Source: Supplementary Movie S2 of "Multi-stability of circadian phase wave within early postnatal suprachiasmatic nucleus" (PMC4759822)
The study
The authors culture coronal brain slices containing the suprachiasmatic nucleus (SCN, the circadian clock) from 2-3 day old PER2::LUC knock-in mice, image bioluminescence for days to weeks, and test how timed temperature pulses affect the spatial pattern of circadian phase.

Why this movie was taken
It follows one SCN slice before and after temperature pulses (6 h, 36.0 to 38.5 °C), called TS1 and TS2 in the supplement; the second falls between day 9 and day 10 according to the matching figure. PER2::LUC luminescence reports PER2 level. Images were taken every 10 min (9 min exposure), binned 3 × 3, smoothed and detrended. Colour probably codes circadian phase computed from this signal, but it could be PER2 level; no colour key is visible in the two frames checked. Single panel: the coloured area is the SCN, black is outside it. The clock runs from 0 d 0 h to 12 d 23 h; distinct frames are roughly 40 min apart (estimated from the frame count). No scale bar; orientation not stated.

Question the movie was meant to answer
How is the circadian rhythm arranged in space across the SCN over time, and does a temperature pulse alter that arrangement?

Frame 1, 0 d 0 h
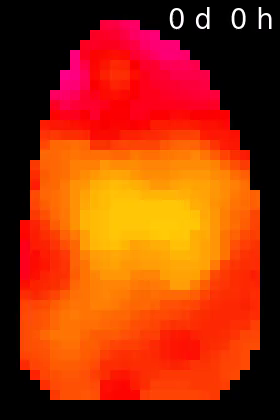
The SCN slice holds thousands of neurons and glia, each carrying its own clock. CLOCK-BMAL1 drives *Per* and *Cry* transcription, PER-CRY complexes accumulate and repress it, and their breakdown starts the next cycle about 24 h later. PER2::LUC reports PER2 protein through this loop. In the SCN generally, VIP, GABA and other signals couple the cells into a common period without making them peak together, so PER2 typically crosses the nucleus as a daily wave. Temperature can shift the molecular clock, probably partly through heat-shock signalling, but coupling is known to buffer the SCN against it. Two 6 h pulses to 38.5 °C will test whether warming rearranges the phase order among regions.

At the start, the SCN is already regionally organised. A central cell population occupies one state, the tapered end sits furthest from it, and the flanks and opposite end lie between, with small patches at the margin departing from their neighbours. Such coherent domains suggest coupled cells with staggered timing, although binning and smoothing also blend neighbouring cells. If the map codes phase, as is likely, the centre and tapered end are offset in time; which leads cannot be told from one frame, and differences in PER2 level remain possible.

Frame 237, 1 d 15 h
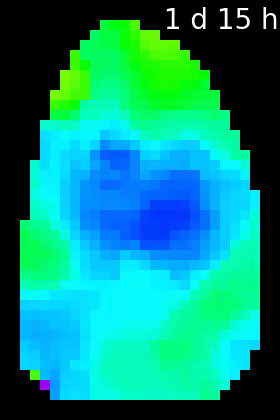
The SCN runs through more than one and a half cycles as a sustained, ordered oscillation. Every region steps one way through the same sequence of states and nearly returns to its starting state after about 26 h. A PER2 level map would retrace its states as the protein rose and fell, so this supports a phase map and settles the earlier doubt. The tapered-end cells lead, because the centre reaches each of their states hours later; the flanks fall between. In other SCN slices PER2 often peaks first dorsally [PMC3017566], so this end may be dorsal, though orientation is not given.

The order holds, but the gap widens from roughly 4 h to about 7 h, and the late central domain breaks into smaller foci. Leading cells probably run slightly faster than central ones, with coupling in this neonatal slice too weak to hold them at a fixed lag. Slow recovery from slicing, or phase estimation, could contribute. The isolated discordant corner is probably weak signal.

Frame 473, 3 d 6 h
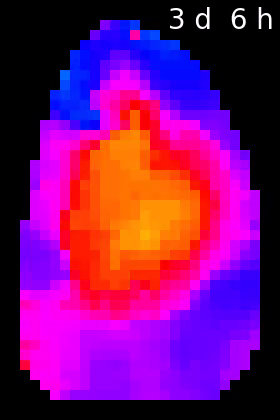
The SCN completes another cycle and a half, and its populations drift further apart in time. Central cells return to matching states about every 26 h, while the tapered-end cells come back roughly 2 h sooner, so their lead grows from about 7 h to 10 h. The flanks and opposite end also pull ahead, to 5-8 h. The slice now has a nearly concentric order, with an early periphery, a late core and steep borders, and the late domain extends a tongue toward the tapered end.

The cells within each domain remain coherent, so local coupling probably holds while long-range coupling fails to offset regional differences in period. Cells along one tapered-end margin briefly disagree with their neighbours, then realign; weak rhythms or unstable phase estimates there could explain this.

The lead widens unevenly, holding near 6-7 h until about 2 d 5 h before climbing, so it also varies within a cycle. Nothing here marks a temperature pulse, and TS1's timing is not given, so the drift cannot be assigned to warming.

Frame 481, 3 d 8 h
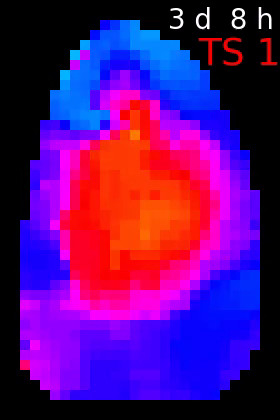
The first temperature pulse now reaches a slice whose regions sit at very different circadian times. TS1 is first marked at 3 d 8 h, probably the start of warming to 38.5 °C. In the last hour and a bit the late core, its tongue toward the tapered end and the early periphery keep their order, but their pace differs: tapered-end and opposite-end cells move on by about 1.6 h and core cells by only 1 h. The core had been easing over the preceding hours. Because the maps are smoothed in time, this may be the pulse's own effect spread backwards, so it is not a clear response to heat.

If the label marks onset, the widening of the regional lag over the first three days preceded warming, so TS1 did not cause it.

The same pulse will meet tapered-end cells roughly 10 h further through their PER2 cycle than core cells. In other SCN and peripheral tissue work, the size and direction of a temperature-induced shift depend on phase, partly through HSF1. Regions could therefore shift unequally, narrowing or widening the gap, unless coupling resists this.

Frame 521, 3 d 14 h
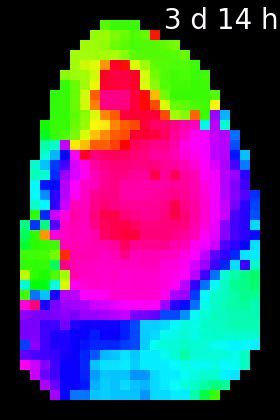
During TS1 the regional clocks respond unequally, and the slice loses its simple early-periphery, late-core order. The label disappears by 3 d 14 h, so it spans the 6 h pulse. Tapered-end cells move through about 7-8 h of the cycle and a small flank population through about 9 h. Opposite-end cells cover only 2-4 h, the core about 3 h, and the flank beside the core barely moves. Tapered-end cells, about 10-11 h ahead before, are now 15-16 h ahead, which on a cycle equals trailing the core by 8-9 h.

Around 3 d 11 h the tongue cells at the core's border flip to core-like states, and the boundary toward the tapered end now runs through the other half of the cycle. Phase therefore winds around points on both flanks.

This fits phase-dependent resetting, probably modestly advancing leading cells and delaying core and opposite-end cells. The same laboratory describes its temperature pulse as lowering PER2::LUC and shows by modelling that a uniform perturbation at the right phase creates such points [PMC9203024]. That argues against simple HSF1 induction of *Per2* as the main cause. However, warming also alters luciferase activity and distorts the waveform, so apparent phase may exaggerate the shift; later cycles must show whether it lasts.

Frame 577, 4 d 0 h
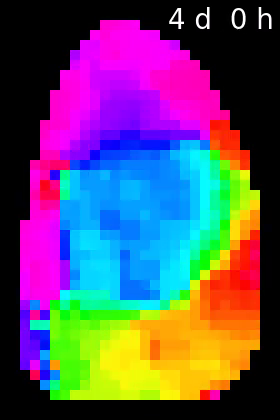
After TS1 the regional clocks run again at nearly their ordinary speed, and the rearranged phase order persists instead of springing back. Over these 9-10 h the opposite end and outer tapered-end cells cover about 10 h of the cycle and core cells about 8 h, so the tapered end still trails the core by roughly 6.5 h. That favours a real clock shift over a purely thermal effect on luciferase, although less than one cycle has passed and detrending could spread the distortion.

The tongue cells are the exception: they advance only about 4 h, letting tapered-end cells close most of a 7 h gap, and a boundary now separates both from the core. Cells on one upper flank race through about 14 h and fall in with the tapered end, while the margin below them nearly stalls and stays scrambled. Local coupling probably pulls the tongue and upper flank toward their neighbours.

States now pass in a loop, tapered end to opposite end to core and back, around a point on the other flank where all phases meet. This resembles a rotating wave, with no region simply first.

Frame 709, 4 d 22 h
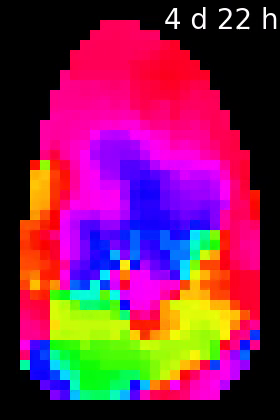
The SCN turns its loop of timing into a core-first order, reversing the periphery-first order seen before TS1. By about 4 d 10 h the narrow border of crowded phases on the flank has shrunk to a few cells, so the rotating-wave-like pattern dissolves there, leaving one meeting point of phases at the opposite end's margin. The outer cells of that flank race through about 16 h of the cycle in 11 h and join the tapered end, while those nearer the core slow. The tongue stays with the tapered end, as local coupling would predict.

Core and tapered-end cells each cover about 21 h of the cycle in 22 h. The core's lead dips from 6-7 h to about 4 h, then returns to 5-6 h, so there is no lasting convergence. Surviving nearly a full cycle after warming strengthens the case for a true shift.

The opposite end now sits furthest from the core. By 4 d 22 h it lies nearly half a cycle away, so it could be called leading or trailing, and their border breaks into cells with conflicting phases, bringing phase crowding back. Coupling there is probably strained by such opposed clocks, although low rhythm amplitude or uneven waveforms could exaggerate this late split.

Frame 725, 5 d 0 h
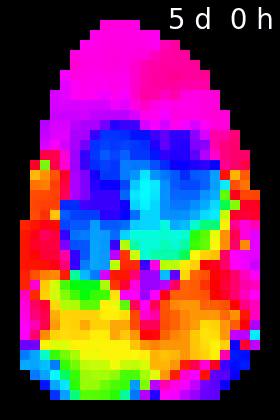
Without any marked pulse, core cells run ahead of the other populations, and the loop of timing reappears, so the core-first order looks transient. In under three hours the core covers about 3.6 h of the cycle, slightly more beside one flank; the tapered end, and the tongue with it, covers about 2 h, most of the opposite end about 2 h, and the flanks under 1 h. The core's lead over the tapered end grows to 7-8 h.

Intermediate states now link lower core to opposite end along one flank, and phases crowd again at both flanks and around the border island. The opposite end, nearly half a cycle away before, now sits about 9-10 h ahead of the core.

Inside the small discordant island in the border, cells move on at near-normal pace, but cells around its edge step backward or leap, so it may hold a local rhythm or simply a weak one. The core's spurt probably reflects an uneven PER2 waveform or phase estimation more than a true period change.

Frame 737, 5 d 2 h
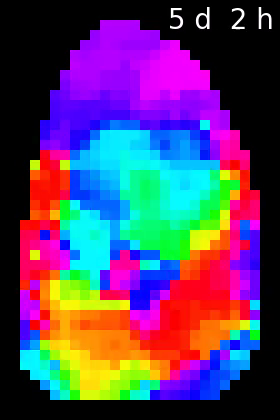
The SCN keeps its loop of timing, with tapered end, core and opposite end still spaced roughly a third of a cycle apart. Core cells advance about 2-3 h in the two hours and the tapered end about 1.5-2 h, so the core's lead stays near 7-8 h. The core's spurt is easing, as expected if it came from an uneven PER2 waveform or phase estimation and not from a faster clock.

The clearest change is at the border between core and opposite end. The discordant island advances about 3 h and spreads as a patch of its own phases, while a few cells along the core's lower edge jump from core-like states to the island's. Those cells sit between populations several hours apart, where opposing signals probably leave the summed PER2 rhythm shallow and its phase easily switched. Genuine recruitment by the island is possible, but binning or unstable phase estimation could give the same jump. Tapered-end cells beside the core also run fast, softening that boundary, which local coupling could produce.

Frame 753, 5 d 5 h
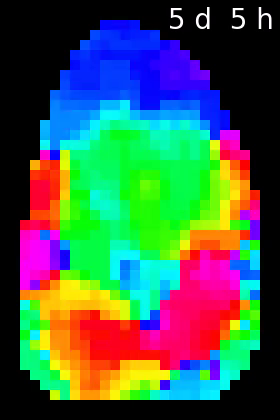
The core draws together, and the discordant border island moves toward it. In about 3 h most core cells advance roughly 3 h, while late cells near the tapered end and along one flank gain 4 h or more, leaving a more uniform core and a smoother gradient into the tapered end. Local coupling could do this, though an uneven PER2 waveform could too.

Island cells, most of them 8-11 h behind the core, cover about 6-7 h and end only 3-4 h behind. PER2 turnover is unlikely to run at twice its usual speed; a weak rhythm increasingly dominated by core neighbours, or unstable phase estimation, fits better, and recruitment of core cells by the island looks unlikely.

The tapered end advances about 3 h but most of the opposite end under 2 h. The loop persists, less evenly spaced: the core is 7-8 h ahead of the tapered end, while the opposite end drops back toward the core. Such uneven pace within one cycle suggests waveform differences more than period differences.

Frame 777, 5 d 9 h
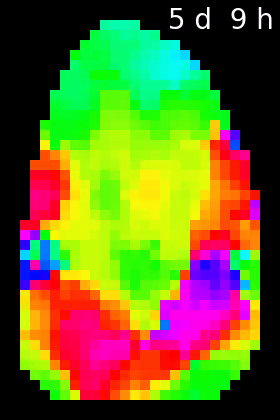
The core and tapered end draw together in time, and the apparent pace of each population depends on where it is in its cycle. In about 4 h, tapered-end cells advance 5-6 h and the border island about 5 h, while core cells keep near-normal pace. The core's lead over the tapered end falls to about 5-6 h across a smooth gradient, and the island now trails the core by only about 2 h, which further supports its absorption.

Most opposite-end cells cover only about 2-3 h, as do separate flank cells in similar states. Unconnected populations slowing in the same part of the cycle points to an uneven PER2 waveform more than to a regional change in period. Coupling may help draw core and tapered end together, but this could prove temporary.

The loop is now lopsided, running opposite end, core, tapered end, with a gap of 10 h or more before closing. Phases still crowd at both flanks, while scattered margin cells at the opposite end settle into a coherent rim.

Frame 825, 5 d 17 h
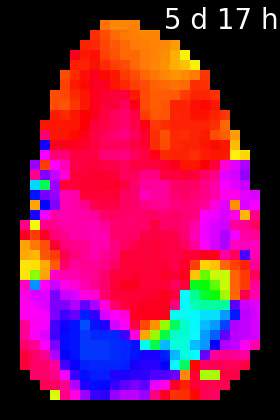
The core now enters the part of its cycle where opposite-end cells lingered earlier, and it slows too. In about 8 h core cells advance 6-7 h, and flank cells in nearby states about 5 h. The opposite end picks up from its earlier crawl to about 7 h, near normal pace, and the inner edge of its corner patch races through 10-13 h. Over this cycle nearly every population is slow in the same states and fast in the opposite ones, which strengthens the case for an uneven PER2 waveform; the tapered end slows least, so anatomy still matters.

Trailing cells therefore close on the slowing core. The tapered end is now only about 3-4 h behind, while the border island and part of the opposite-end rim nearly match it. Coupling may contribute, but compression alone could do this, so the gap may reopen when the core speeds up.

The opposite end stays apart, its lead holding near 7 h. At the corner patch, phases crowd through the rest of the cycle within a few cells. One flank cluster becomes coherent, while the margin above it fragments, probably from weak rhythms.

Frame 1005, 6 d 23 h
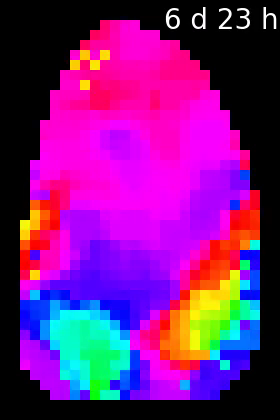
The SCN completes a full cycle with the core still ahead of the tapered end, an order gained after TS1, so that rearrangement outlasts warming by more than three days. Core cells return to matching states after about 26 h. The tapered end trails them by 3-4 h for the first day, then by less than 2 h, so the gap narrows instead of reopening. Lasting local coupling now explains this better than brief waveform compression alone. Opposite-end cells still lead, by about 7 h, then 5 h, then 9 h, with no steady convergence. PER2 states thus sweep from the opposite end through the core to the tapered end, whereas the tapered end came first at the start.

The loop of timing has largely contracted to the corner patch, where a full cycle of phases is packed between core and outer flank. Patch cells nearly stall, then race, unlike other populations passing the same states, which suggests a weak, distorted rhythm between opposing neighbours. Late on, adjoining flank cells stall too, lengthening the discordant strip, and the main opposite-end cells begin to pull away as an enclosed pocket, though phase estimation may contribute.

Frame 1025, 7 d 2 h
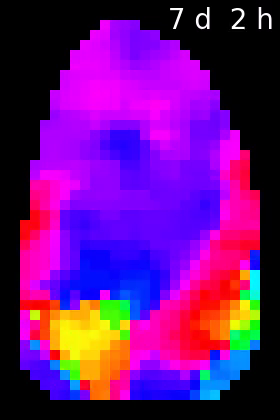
The main opposite-end population runs far ahead of its neighbours as an enclosed pocket, in effect a phase bubble, and passes through antiphase with the core. Its cells advance coherently through about 7 h of the cycle in roughly 3 h, while core and tapered-end cells cover only 2-2.5 h. Its lead grows from about 9 h to about 14 h over the core as a whole, and to about 12 h over the lower core beside it, so the opposite-end-to-core-to-tapered-end sweep I described no longer holds as a simple order.

PER2 turnover is unlikely to go this fast. Opposing signals probably leave a shallow, distorted PER2 rhythm whose computed phase swings quickly; coherence argues against random noise, though smoothing helps create it.

The border supports this: cells that bridged the two populations with intermediate states scatter or take the opposite end's side, while outer-margin cells jump to join the flank. The corner patch advances only about 3-4 h, so the opposite end closes much of the distance to it. Both flanks move on and their discordant margin cells partly realign, leaving belts about 4-5 h behind the core.

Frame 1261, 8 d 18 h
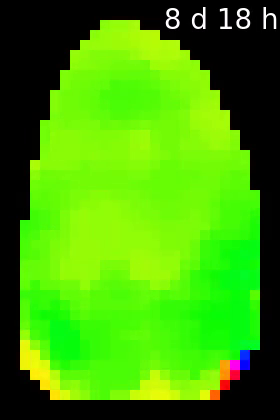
The SCN pulls itself into near-synchrony with no temperature pulse marked. The loop of timing disappears within the first half day, and by 8 d 18 h nearly all cells lie within about 3 h of one another, so coupling can reconcile even the opposed clocks.

The opposite end joins by the long way round. Already past antiphase, and so about 10 h behind the core when counted the short way, its main population runs fast to about 7 h behind by 7 d 6 h. It then advances slightly faster than the core, narrowing the lag to about 3 h by 7 d 22 h and under 2 h at the end. The flanks and corner patch close in similarly, the tapered end comes within an hour of the core, and only the outer rim stays slightly ahead, with a few discordant corner cells.

Synchrony holds across several cycle positions, and pace hardly depends on cycle position any longer, which favours real coupling, probably VIP-dependent, over waveform compression. TS1 reversed the earlier divergence and may have made this possible, but slow recovery in culture remains an alternative.

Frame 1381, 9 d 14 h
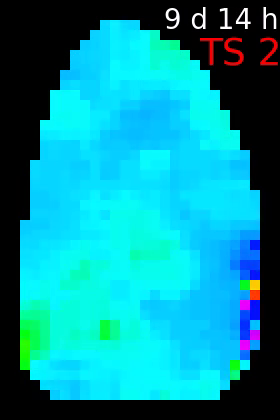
The SCN carries its near-synchrony through most of another cycle and meets the second pulse as almost one population. Most cells advance together through about 18 h of the cycle in 20 h and stay within about 3 h of one another. Parts of the core and the tapered-end edge keep slightly ahead, the flank beside the discordant corner trails by about 2 h, and the opposite corner of the outer rim leads by 2-4 h. Holding these modest offsets across so many states supports sustained coupling.

Discordance spreads along the trailing flank's margin. Its cells jump between unrelated states, so weak rhythms and unstable phase estimates fit better than a travelling wave.

TS2 is first marked at 9 d 14 h. Before it, from about 9 d 8 h, pace eases to roughly half normal and the spread narrows from about 3 h to 2 h. Slowing also preceded the TS1 label, so smoothing and phase estimation probably spread each pulse's effect backwards; an uneven PER2 waveform is the alternative. TS1 hit regions at opposed phases; if phase determines the response, most cells should now shift alike, leaving their order largely intact.

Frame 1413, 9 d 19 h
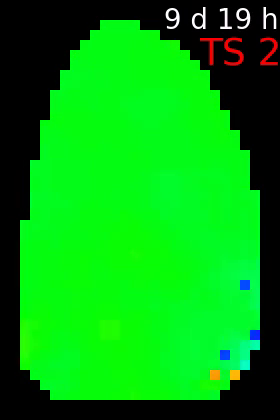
TS2 first nearly stalls the SCN, then releases it as a much tighter population. In the first 2 h of warming most cells advance less than 1 h; from about 9 d 16 h the whole population moves on at normal pace or slightly faster. Meanwhile the spread across nine-tenths of the cells falls from about 2 h to 1 h, completing a narrowing already under way before the label. Lagging cells gain most, about 4.5 h over the 5 h interval, and core cells just under 4 h. The leading corner of the outer rim falls back by 1-3 h before moving on.

My earlier expectation that cells would shift alike was therefore too simple: the order survives only faintly. Heat probably gives all cells a common cue, holding leaders back more than laggards, with coupling helping. A shared thermal change in luciferase output, or a drop in PER2::LUC, could also impose a common waveform, and the rim's reversal makes that caution important; cycles after cooling must decide.

Margin cells on the trailing flank largely join too, leaving a few discordant corner cells, probably with weak rhythms.

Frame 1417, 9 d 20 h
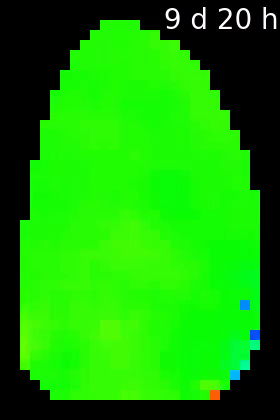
TS2 ends, and the SCN leaves it as one tightly timed population: the label is gone by 9 d 20 h, and most cells have advanced by roughly an hour or less, about normal pace, while staying within about 1 h of one another. Cooling therefore causes no immediate rebound or scattering. That weakly favours a real common reset over a purely thermal effect on luciferase, but the slice may still be cooling, and detrending could hide a quick change.

The core, tapered-end margin and outer rim at the opposite end look slightly ahead again, while the flank beside the discordant corner trails. These offsets are small but resemble the order before TS2, so regional differences were probably compressed and not erased.

At that corner, some discordant spots fall in with their neighbours while others appear nearby or jump to unrelated states. Such switching still suggests weak PER2 rhythms with unstable phase estimates, not a separate clock population.

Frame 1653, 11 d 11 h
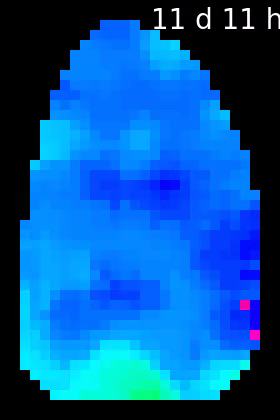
The tight timing seen during TS2 relaxes within hours of cooling, but the SCN stays close to synchrony. By 10 d 9 h the flank beside the discordant corner trails most cells by about 2 h and the outer rim at the opposite end leads by 3-4 h. The rim's lead reaches nearly 5 h around 10 d 13-18 h, then eases to 3-4 h, while the flank's lag changes little. A focus within the core falls about 1 h behind, and tapered-end cells end slightly ahead.

The lagging flank repeats the order seen before TS2, but the strongest lead moves from one corner of the rim to its middle. Regional period differences balanced by coupling probably restore some of the old offsets. This weakens my case for a lasting common reset: TS2 compressed the timing briefly, or heat altered the reporter's waveform. TS1, by contrast, left a durable rearrangement, as expected if regions in opposed phases shift unequally.

Most cells cover about 16 h of the cycle in the first 13 h, then return to ordinary pace. This repays the stall: since TS2 began they have covered about 20 h in 19 h, so little net shift is visible. Discordant margin cells mostly align, but two reappear.

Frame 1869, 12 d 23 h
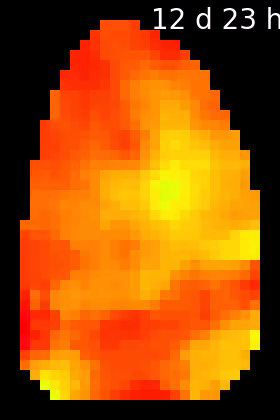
The SCN ends the recording as a loosely synchronous population in which the starting order, early periphery and late core, re-emerges in milder form. Most cells cover about 36 h of the cycle in 36 h and stay within roughly 3 h of one another. A central focus falls from about 2 h to 3 h behind the tapered end. Regional period differences probably resurface, with coupling now limiting the drift.

The opposite-end rim splits: its middle keeps a lead of 1-2 h, while both corners pass from leading to trailing. On the once-trailing flank, a belt gains about 2 h on its neighbours by 12 d 5 h, covering 10-11 h of the cycle in under 9 h, and isolated discordant cells come and go. Weak rhythms, or detrending near the record's end, could explain these changes.

Three days after TS2, no lasting tightening remains. TS1 was followed by durable reordering and eventual synchrony, but one slice without an unheated control cannot prove cause.

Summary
SCN cells each run a PER2 feedback clock, and coupling keeps neighbours in related timing. The map most likely shows phase, since regions step one way through the same states. At 0 d 0 h the tapered end leads the core by about 4 h. By 3 d 6 h the lead reaches about 10 h, with local domains still coherent, so regional periods (about 24 h against 26 h) probably differ more than coupling can offset.

During TS1 (3 d 8 h to 3 d 14 h) the tapered end covers about 8 h of the cycle but core and opposite end only 2-4 h, and phases come to wind around points on the flanks. Order then changes repeatedly: the core leads the tapered end, and the opposite end becomes an enclosed phase bubble that passes antiphase with the core around 7 d 1-2 h. By 8 d 18 h most cells lie within about 3 h. TS2 (9 d 14 h to 9 d 20 h) briefly stalls the population and leaves it within about 1 h, but the tightening relaxes within hours of cooling. At 12 d 23 h a loose early-periphery, late-core order returns.

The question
The movie answers this partly. It clearly shows spatial order: coherent regions hold staggered phases (0 d 0 h), which drift apart before heating (3 d 6 h). TS1 coincides with an abrupt reordering (3 d 8 h to 3 d 14 h) that persists after cooling (4 d 0 h, 5 d 9 h), making a real shift likely. Near-synchrony follows days later (8 d 18 h), so its link to TS1 is weaker. TS2 tightens phase only briefly and its stall is repaid by 10 d 9 h, leaving no lasting rearrangement. The pulses met different starting patterns, which may explain their different effects. Later work from the same laboratory, with pulses at 3.3 and 9.6 days, likewise reports phase singularities lasting about 3 days after the first pulse and none after the second [PMC9203024]. One slice without an unheated control cannot establish cause, smoothing blurs the onset of each response, and heat may also alter luciferase output.

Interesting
First, phases wind around points on the flanks from 3 d 12 h, and such points come and go until about 7 d 10-15 h. Unequal resetting may create rotating waves that coupling later removes. Confidence is high for the winding and moderate for the cause. Map phase singularities from raw traces in many heated and unheated slices.

Second, opposite-end cells reach synchrony the long way, passing antiphase around 7 d 1-2 h. Opposing signals may weaken their rhythm and let its phase swing. I am fairly sure of the path, less of the mechanism, because phase estimation may exaggerate it. Track amplitude and single-cell traces, and block VIP or GABA signalling.

Third, early-periphery, late-core order returns mildly by 12 d 23 h, suggesting stable regional period differences. Confidence is low to moderate, given possible end-of-record detrending errors. Compare periods in separated regions or during reversible tetrodotoxin treatment, in longer recordings.

